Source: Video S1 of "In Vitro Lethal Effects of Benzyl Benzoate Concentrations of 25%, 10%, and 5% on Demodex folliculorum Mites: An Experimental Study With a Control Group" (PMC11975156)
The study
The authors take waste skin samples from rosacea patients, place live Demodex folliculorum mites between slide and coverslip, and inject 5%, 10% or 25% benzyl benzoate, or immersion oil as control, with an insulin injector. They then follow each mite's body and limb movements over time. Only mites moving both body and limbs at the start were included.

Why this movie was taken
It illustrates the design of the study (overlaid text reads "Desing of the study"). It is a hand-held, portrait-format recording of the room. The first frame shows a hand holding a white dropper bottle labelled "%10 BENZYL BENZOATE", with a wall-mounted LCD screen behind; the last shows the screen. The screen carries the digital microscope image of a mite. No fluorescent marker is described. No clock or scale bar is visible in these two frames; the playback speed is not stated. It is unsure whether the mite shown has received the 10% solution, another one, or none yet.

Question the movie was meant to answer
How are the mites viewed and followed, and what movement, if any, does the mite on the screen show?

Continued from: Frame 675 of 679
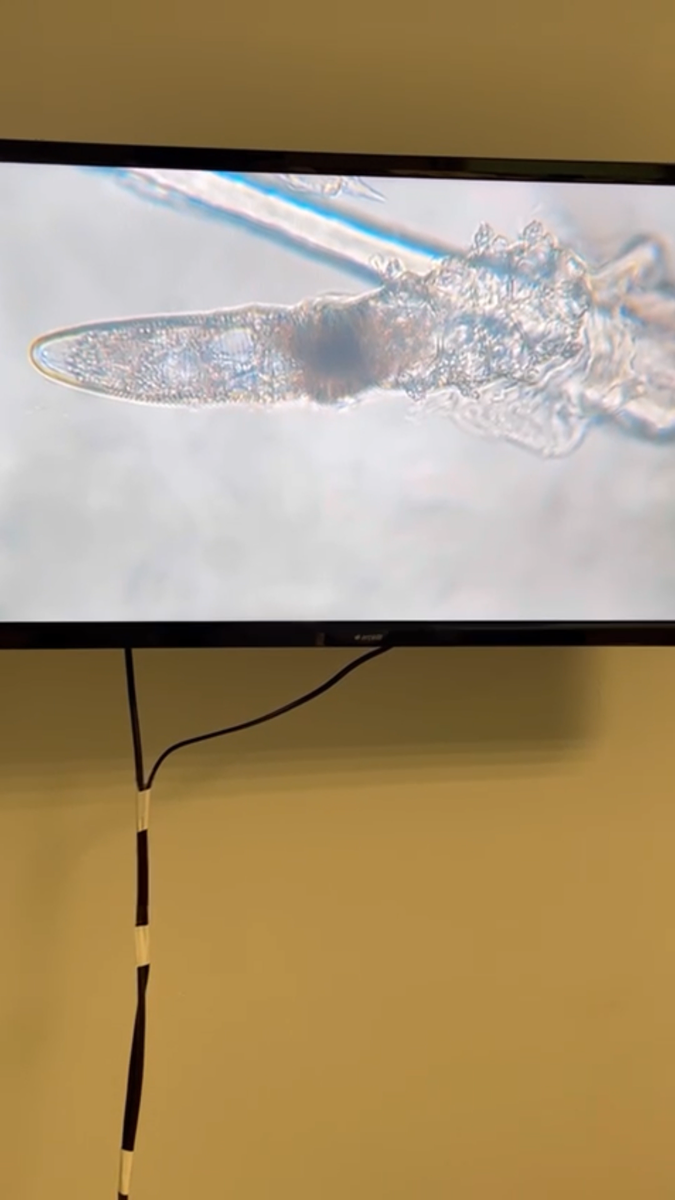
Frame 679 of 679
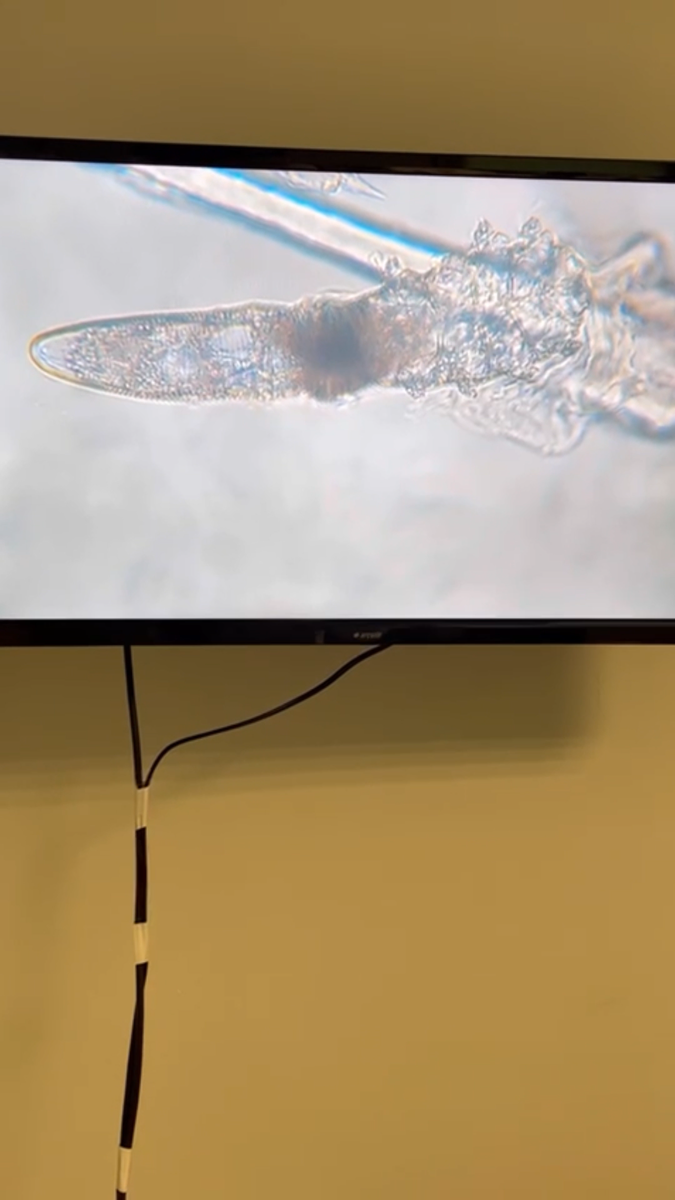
The mite makes no visible movement in these last few frames. Its opisthosoma stays almost in line with the front, and the tail keeps its angle and gap to the neighbouring shaft. Mite, shaft and wall screen shift together, so the small displacement comes from the hand-held camera. The pale patches keep their spacing from the dark mass, and the two forward legs on the podosoma still stand out without a new stroke.

This stillness is far shorter than the pauses that separated earlier swings, so it probably falls within such a rest and cannot mark the onset of paralysis. The smooth, intact tail outline also gives no sign that the cuticle or internal fluid pressure has failed. The movie therefore ends with a mite that had recently been moving its body and its legs; whether benzyl benzoate had reached it, and at what dose, remains unknown.

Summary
A *Demodex* mite moves with two linked systems: muscles drive the stubby legs of the podosoma, and body-wall muscles probably bend the ringed, fluid-filled opisthosoma. Both need working nerves and muscles, so the study uses movement as a sign of life. Times are frame numbers because no clock is shown.

Measured against the neighbouring shaft, the mite swung its tail toward it from about frame 45 to 113, bending near the dark mass, perhaps stored digestive material. After a hold it crept closer until about 177, dropped back quickly around 181, and rose slowly again from 205 to about 300. Quick drops followed around 361, 463 and 487, with a slow lift between 373 and 433. Slower sinking came at about 545–580 and 637–665. By 679 the body lay nearly straight.

From about 121, separate legs reached and withdrew again and again. The hindmost shaft-side leg went out by about 130, in by 190, out by 270, in by 350, out by 390, in by 493, and out again by 585. The two forward legs often alternated. Tail outline changed little, so the cuticle and internal fluid pressure probably stayed intact.

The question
The movie answers the question largely. Viewing is clear: the mite is followed live on a wall screen carrying the microscope image, and the caption seen from about frame 310 says the large screen is used to track movements. Body movement is clear, because the tail changes angle while the shaft stays fixed (compare 141 with 679). Limb movement is also clear: leg stubs extend and fold at different times while the shaft edge and the skin flap stay equally sharp and in place. In another *Demodex* study, legs and mouthparts kept working on a slide and were the main sign of life [PMC8166727]. The caption by frame 145 announces application, but no injection is seen and this mite's dose is not given, so the movie cannot show an effect of benzyl benzoate.

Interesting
1. The mite lifts its tail slowly, over tens of frames, and often drops it within about six to eight. Holds lie between, while legs keep stepping, so scoring the body alone in short windows could mistake a rest for paralysis. I am sure of the pattern in this mite. Timed recordings of oil controls, with legs scored too, would give the pause distribution.

2. The body has two ways of turning. Some slow bends form near or behind the dark mass, where the cuticle creases. In the quick drops the dark mass moves with the tail, and the pivot lies within the podosoma. The positions are measured; that body-wall muscles make the first and the legs the second is a guess. Tracking curvature in many mites, with phalloidin staining of muscle, would test it.

3. The quick drops come as, or soon after, the hindmost shaft-side leg draws in (near 181, 361, 463 and 487). Perhaps this leg helps prop the body and the body recoils when it lets go. Four events in one mite are few, and the tail also rose around 205–260 with this leg folded, so my confidence is moderate to low. High-magnification recording of debris-free mites, before and after known doses, would test whether legs and body fail together under the ester.

